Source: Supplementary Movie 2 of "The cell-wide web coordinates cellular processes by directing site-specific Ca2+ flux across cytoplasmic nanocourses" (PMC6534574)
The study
The authors image calcium in single smooth muscle cells freshly isolated from rat pulmonary arteries, to ask how one ion can control different functions in different parts of a cell. They compare narrow cytoplasmic regions beside the plasma membrane, farther from the nucleus, around the nucleus and within the nuclear boundary.

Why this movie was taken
It is a magnified view of the cytoplasm just beneath the plasma membrane (subplasmalemmal) in a cell at rest, with no drug added. The cell is loaded with Fluo-4, a calcium indicator that brightens as calcium rises. Images are deconvolved confocal sections in pseudocolour showing relative fluorescence in arbitrary units: black and purple low, orange and yellow high. The display threshold was set for this type of region, so black need not mean no calcium. Single panel, no printed clock or scale bar. Sampling in these experiments was 0.5 Hz (about 2 s per frame) at about 22 °C; the movie's own interval is not stated. Estimated resolution is about 230 nm in the image plane.

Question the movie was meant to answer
How is the calcium signal distributed in this region of a resting cell, and does it change over time or position?

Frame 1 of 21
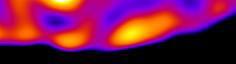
This pulmonary artery smooth muscle cell is at rest, yet the calcium signal just beneath its plasma membrane is already uneven. Fluo-4 is bright in discrete patches: an elongated one lying along the membrane, a smaller neighbour separated from it by a dimmer gap, a weaker one beyond that at the end of the strip, and the brightest deeper in the cytoplasm, cut off by the edge of the view. Dim pockets lie between them. The black beyond is mostly outside the cell, but its border is where signal falls below the display threshold, not a labelled membrane.

In smooth muscle generally, sarcoplasmic reticulum (SR) lies close under the plasma membrane. Ryanodine receptors release calcium from it, SERCA pumps take calcium back, and membrane channels, pumps and exchangers move calcium across the cell surface. Narrow clefts and buffers restrict its spread, so local release can act on nearby targets, such as calcium-activated potassium channels that favour relaxation [PMC6815135]. In rat pulmonary artery cells, RyR1 is the main ryanodine receptor in this region [PMC7587525].

The bright patches are probably places where resting release or entry locally outpaces removal. None of these membranes or proteins is labelled, and uneven dye loading or dye trapped in organelles could also brighten Fluo-4; one frame cannot separate these.

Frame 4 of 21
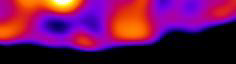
The resting cell keeps redistributing calcium beneath its membrane, but not equally everywhere. The elongated membrane patch shrinks to a compact spot, fades, then returns as a broad zone reaching deeper into the cytoplasm. Its smaller neighbour weakens over the same frames, while the hotspot at the nearer end of the strip flares in frame 3 to become the strongest on the membrane. Toward the far end, a crescent of Fluo-4 signal appears, gives way to a patch slightly deeper in, and is gone by now. The deep patch stays brightest but is not constant: it swells in frame 2, to about twice its first area, then shrinks.

Uneven dye loading alone would not readily produce such turnover. Probably release or entry sites take turns being active while SERCA and membrane transporters clear calcium locally, though noise sharpened by deconvolution could add to the flicker. The signal's edge shifts with these patches, as expected of a display threshold. If frames are about 2 s apart, brief releases would be missed, so successive patches need not be one moving signal. Dye fixed in an organelle could keep the deep patch bright, but would not by itself explain its swelling.

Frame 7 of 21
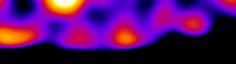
The resting cell's calcium signal breaks up from a broad zone into separate hotspots, and several of them keep to preferred regions. The broad zone narrows to a slanted band, weakens in frame 6, and returns in frame 7 as a compact spot against the membrane, while dim pockets open in the cytoplasm behind it. At one end of the strip, another membrane hotspot persists and is strongest in frame 7. Toward the other end, a Fluo-4 patch appears by frame 5 and persists, weakening, to frame 7. A deeper spot beside it is strong only in frame 6, so it could be flicker. The bright deep patch stays put. Signal over the whole view has dropped by about a fifth since frame 4, so part of this break-up may be dimming that leaves only the peaks above threshold.

Sparks in arterial smooth muscle can rise and half-decay in about 20 ms each [PMC3170618]. If frames are about 2 s apart, the lasting patches are therefore more likely repeated release or sustained entry in the same regions, perhaps SR-plasma membrane junctions, with SERCA and surface transporters clearing calcium between them. Uneven dye combined with noise could also keep patches in place. No wave sweeps along the membrane at this sampling.

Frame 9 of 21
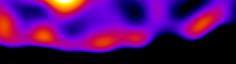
The resting cell keeps a chain of calcium hotspots beneath its membrane while their strength and shape change from frame to frame. The elongated patch at one end bulges into the cytoplasm in frame 8, then resolves into two smaller spots by frame 9. Next along, a weak spot almost fades before a stronger one appears farther along the membrane. The following hotspot shifts slightly and weakens, while the farthest persists and stretches along the membrane. A deeper patch between these last two strengthens, then fades.

Probably neighbouring release or entry sites vary independently, with local uptake and extrusion keeping their calcium from merging into a cell-wide rise. Recurring activity within preferred regions fits better than strictly fixed points, because several hotspots shift or reshape. Small cell movement or focus drift could also shift spots, but would not easily make neighbours change in opposite ways; noise could. The deep patch persists but its bright area shrinks by about a third; its centre is at the top of the display range until now, so small changes in its peak would not show.

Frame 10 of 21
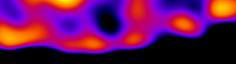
The resting cell raises calcium signal across most of this strip within one frame, by about a quarter overall, while a few places lose it. At one end of the membrane, the two small spots merge into a brighter elongated patch. The middle hotspots persist with only modest shifts. Beyond them, the elongated hotspot gives way to a compact spot, and a brighter patch appears farther along. Deeper in, a Fluo-4 band now fills a former dim pocket, while signal falls sharply beside it to leave a new pocket close to the membrane. The deep patch also dims, to its smallest and weakest so far.

Gains and losses side by side suggest local release or entry in some places and SERCA uptake or diffusion outpacing supply in others. An unlabelled organelle moving through the section could instead exclude dye from the new pocket. The pattern also changes more in this step than in any before it, so a change of focus that brought a different layer into view could explain both the broad gain and the dimmer deep patch; deconvolved noise could add to it. Sideways drift of the whole cell fits poorly, because the deep patch keeps its place along the cell while other spots shift by different amounts.

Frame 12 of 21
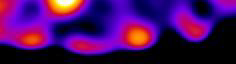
The resting cell loses the broad rise of frame 10 and leaves its subplasmalemmal hotspots more isolated as the cytoplasm between them dims. Signal over the whole view falls by more than a quarter in two frames. The far-end patch collapses by frame 11 and stays weak, while the hotspot two places back strengthens and holds into frame 12. The hotspot between them weakens and stretches. At the opposite end, the elongated patch splits in two and one compact membrane spot remains clear, while the next membrane patch fades in frame 11 and only partly recovers. The deep patch, weak through frame 11, returns to the top of the display range, though over a smaller area than in frames 2 to 7.

A hotspot that strengthens during a general fall argues against bleaching as the only cause, but does not exclude bleaching or a wider calcium fall underneath. Probably release or entry has risen at that site, while SERCA and surface transporters clear calcium where supply has dropped; focus drift and noise remain possible.

The frame 10 pocket mostly refills by frame 11 before another opens nearby, so a stationary organelle excluding dye is unlikely. The deep patch persists but varies, so fixed trapped dye alone explains it poorly.

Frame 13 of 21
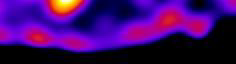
The resting cell lets calcium signal bridge sites near the far end that were separate, even as its strongest membrane hotspots weaken and the view as a whole dims further. The hotspot that had held through frame 12 fades to about half its strength, while a new peak appears in the dim gap between it and its farther neighbour. That neighbour shrinks from an elongated patch to a compact spot. At the opposite end, two membrane patches also weaken, and cytoplasm at the edge of the view dims sharply. The deep patch stays bright but smaller.

The new peak is brighter than the bridge, which passive spread from the fading hotspot would not readily produce, so it may have its own release or entry. Seen in one frame only, this is weak evidence: the elongated neighbour may have divided and shifted, or noise or focus drift contributed. Calcium from one site could in principle trigger ryanodine receptors at the next, but RyR1, the main form near this membrane, is reported to be relatively insensitive to such triggering [PMC7587525], and one sparsely sampled step cannot show it. The isolation in frame 12 was therefore passing at the far end, though dimming between sites continues elsewhere.

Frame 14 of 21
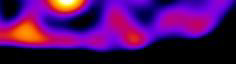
The resting cell sharply increases calcium at one membrane site while activity falls at another. Near one end of the membrane, a modest hotspot becomes the strongest membrane patch in view, broadening inward and filling the gap to its neighbour at the edge. Just behind it, the cytoplasm drops below the display threshold. The middle hotspot strengthens again, with a band of Fluo-4 signal reaching deeper into formerly dim cytoplasm, while the two far-end spots blur into a weaker patch, so frame 13's new peak lasts only one frame as a separate site. The deep patch stays bright.

A burst of SR release or surface entry probably feeds the strengthened site, with buffering and SERCA uptake limiting spread inward. The same end of the strip was bright before, in frames 3, 7, 8 and 10, so this looks like a return of activity to a preferred region. Signal over the whole view also rises by about a fifth, so a small focus change may contribute, since the signal's edge bulges outward at the middle hotspot. The adjacent pocket could be deepened by deconvolution.

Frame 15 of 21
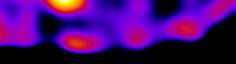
The resting cell ends the burst that dominated its membrane in frame 14 within one frame while a neighbouring site becomes active. The patch collapses to a weak remnant. Beside it, a gap falls below the display threshold all the way to the membrane. Just past that gap, a stretch that held only modest Fluo-4 signal becomes the strongest membrane hotspot. The middle hotspot dims, while the far-end patch condenses into a brighter spot and signal rises along the membrane beyond it.

So the frame 14 burst was brief: its release or entry probably stopped, and SERCA, surface transporters and diffusion cleared the calcium. The neighbour may have been activated separately, because passive spread should leave a graded bridge, but a dark gap in a single frame is only weak evidence for this. A fast triggered release between frames remains possible, as do noise and deconvolution deepening the gap. Focus drift alone fits poorly, because the deep patch changes little while nearby membrane sites swap strength.

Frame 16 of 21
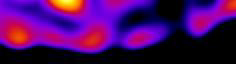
The resting cell reconnects two calcium hotspots near one end of the membrane while opening a new gap farther along. Fluo-4 signal recovers strongly at or near the site of the frame 14 burst, and a continuous bridge replaces the dark gap, which therefore lasted only one frame. The next hotspot stays strong, but its peak lies farther along the membrane. The middle hotspot keeps its place but becomes isolated, as cytoplasm behind it and the stretch toward the far end drop below threshold. The far-end spot weakens, while signal at the view's edge beyond it rises.

Renewed release or entry probably supplies the recovering site and perhaps the bridge, while SERCA uptake, extrusion or diffusion outpaces supply in the new gap. Uniform drift fits poorly, because two peaks shift similarly while the middle and deep patches barely move; local movement, focus change or deconvolved noise could contribute.

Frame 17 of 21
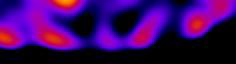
The resting cell shifts calcium activity into the former bridge between two membrane hotspots, while the hotspot on the far side of it collapses and the deep patch drops sharply, to its weakest so far. The bridge becomes a strong elongated patch; only a weak remnant lies farther along the membrane, and the cytoplasm behind drops below threshold. The opposite neighbour stays bright but moves toward the view's edge. The middle hotspot sends a Fluo-4 band inward, partly refilling frame 16's gap, and the far-end spot brightens as the edge beyond it weakens.

Passive spread from its neighbours should not build a peak in the bridge, so local release or entry may have risen there, while SERCA, extrusion and diffusion outpaced supply in the new pocket. One frame cannot exclude a hotspot that moved between samples, or deconvolved noise. The deep patch loses most of its bright area without shifting along the cell, and the signal's outer border near one end keeps its place, so sideways drift explains this step poorly. A fall in calcium there or a change of focus are both possible.

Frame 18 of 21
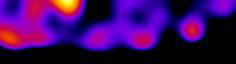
The resting cell loses the short-lived hotspot in the former bridge, recovers its deep patch, and spreads a low calcium signal through cytoplasm that was dim a frame ago. The bridge patch collapses to a modest shoulder on its neighbour near the view's edge, while a Fluo-4 band behind it strengthens inward. The weak remnant on the other side brightens only slightly and shifts back toward the lost patch. The middle hotspot persists, but its inward band gives way to weak signal that largely refills the pocket behind it. The deep patch regains most of the area it had lost; the far-end spot becomes more isolated as its neighbour fades.

The refilled pocket has no peak of its own, so calcium spreading from nearby sites could explain it, and only a small rise above the display threshold is needed. At the collapsed patch, supply probably fell while SERCA, extrusion and diffusion continued; as a peak it lasted one frame, so it is weak evidence for a local source. The deep patch's loss in frame 17 was likewise a one-frame dip, which a slow loss of dye from it would not explain. Focus change or noise remains possible.

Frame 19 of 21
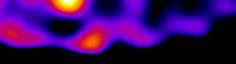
The resting cell rebuilds a strong hotspot at a membrane site that was only a weak remnant in frame 17, while activity falls elsewhere along the membrane. That site, still weak in frame 18, is now the strongest membrane patch in view. The neighbour near the view's edge dims and its inward Fluo-4 band fades; the middle hotspot weakens into a slanted streak, and the far-end spot collapses to a faint band.

The site lies near where a hotspot was strong in frames 15 and 16, which fits renewed SR release or surface entry in a preferred region. The rise itself is nearly all in this one frame and the peak has moved over three frames, so noise or a shifting source cannot be excluded. The deep patch brightens again, yet a pocket below the display threshold opens between it and the new hotspot. Calcium spreading straight from the deep patch is therefore an unlikely supply, though deconvolution may deepen the pocket. SERCA, extrusion and diffusion probably outpace supply at the fading sites; local movement or focus change could contribute, especially at the far end.

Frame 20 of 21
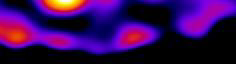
The resting cell ends the membrane burst that peaked in frame 19, while calcium rises at sites on both sides of it. The strongest hotspot collapses to a faint rim. Its neighbour near the view's edge brightens, and a modest spot appears in the former bridge between the two. The middle streak condenses into a strong, isolated hotspot as the cytoplasm around it dims, and the far-end band brightens and extends inward.

Supply at the collapsed site probably fell while SERCA, extrusion and diffusion continued, and release or entry resumed at the middle and far-end regions, both active earlier. The middle hotspot is unlikely to be fed by spread from the lost one, because little Fluo-4 signal links them, though sampling could miss a brief connection. Focus change or noise could contribute.

The deep patch stays intense. The pocket beside it survives the neighbouring collapse, so it may be a deconvolution undershoot around that patch or cytoplasm where uptake keeps calcium low.

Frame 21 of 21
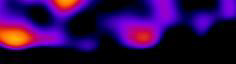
The resting cell ends the movie with one membrane hotspot flaring while most of the strip is at its dimmest. At one end of the membrane the hotspot becomes the strongest since frame 10, as the bridge spot beside it fades into its shoulder. The middle hotspot stays active: it broadens, its peak shifts slightly toward the far end, and a new Fluo-4 band rises in the cytoplasm behind it. The far-end band breaks into a weak spot and an edge patch. The deep patch drops sharply, about as far as in frame 17, while a faint bridge splits the pocket below it.

The flare is probably renewed release or entry at a site that was already bright several times. The inward band is stronger deeper in than where it joins the middle hotspot, so spread from the membrane alone fits poorly; a deeper source, perhaps SR release, may contribute, or local movement or focus change shifted the far-end signal inward.

Over the movie, calcium signal stays patchy and changeable, with recurring preferred regions and no resolved wave. Average brightness in the view falls by more than half, unevenly, which bleaching, focus change or lower calcium could each produce. Without labels or blockers, the channels and pumps responsible remain inferred.

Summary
In smooth muscle generally, calcium entering across the membrane or released from SR is buffered, pumped back by SERCA or extruded, so its signal can stay local. This resting cell shows a patchwork consistent with that. In frame 1 (time zero), Fluo-4 marks two strong membrane hotspots, a weaker one at the end of the strip and a very bright deeper patch. Individual sites then strengthen and fade: the site at one end flares in frames 3, 7–8, 10, 14 and 21 (4, 12–14, 18, 26 and 40 s, if frames are 2 s apart), and another peaks in frame 19 (36 s) and is lost by frame 20. The middle hotspot recurs through the whole movie within about a tenth of the view's length, sometimes only faintly. The deep patch is always present but dips sharply in frames 10–11, 17 and 21. Beneath these changes, average display brightness falls by about 59% from frame 1 to frame 21, with a passing rise in frame 10. Local supply and removal probably set the patchwork; this movie did not test channels and pumps. Related work from pulmonary artery cells attributes such resting hotspots mainly to SR calcium leak through ryanodine receptors, because emptying the SR with SERCA inhibitors weakens them and blocking the receptors abolishes them [PMC7587525].

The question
The movie answers this partly. The distribution is clearly uneven: bright patches sit beside dim pockets in every frame (1, 10, 14, 18 and 21 show this well). The signal also changes with time and position: neighbours swap strength in frames 14–15, and a site peaks in frame 19 and is lost by frame 20. Activity favours certain regions, and no wave or sustained view-wide rise is resolved; the sustained view-wide change is a fall. How much of the flicker is calcium is less certain: apart from the stable layout and slow fade, one frame hardly predicts the next, as expected from events briefer than the frame interval but also from deconvolved noise. Focus change and local movement could contribute. One cell region in arbitrary units gives no concentrations, and this movie does not compare other cell regions.

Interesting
1. Membrane hotspots recur at preferred positions, most clearly the middle one and the one at the end (frames 8, 10, 14, 21), more often than chance placement would give. They may mark SR–plasma membrane junctions, perhaps with RyR1, the main ryanodine receptor reported there [PMC7587525]. Confidence is high for recurrence, low for regular spacing or identity. Test with faster imaging, a calcium-insensitive dye as a control, junction and RyR1 labels, and ryanodine or removal of external calcium.

2. The deep patch stays near one place but varies in size and intensity, recovering from its frame 17 dip within one frame. It is cut by the view's edge and often saturates the display, so its true peak is unknown. It could be a persistent release region or dye inside an organelle, such as a mitochondrion, with focus changes adding variation. Confidence is high for persistence, low for cause. Test with SR and mitochondrial markers, cytosolic dye washout by gentle permeabilisation, and SERCA block.

3. The fall in signal is regional: mean brightness drops by about 70% toward the far end but under 40% at the opposite end, whose hotspot still flares in frame 21 about as strongly as in frame 10. Bleaching is a likely contributor, since two other resting-cell movies of the study each fade by about 40%, but it need not be the only cause; local calcium fall, focus drift or cell movement could add to it. Confidence is high for the dimming, low for a calcium fall. Test with a ratiometric indicator, a membrane marker and z-stacks.

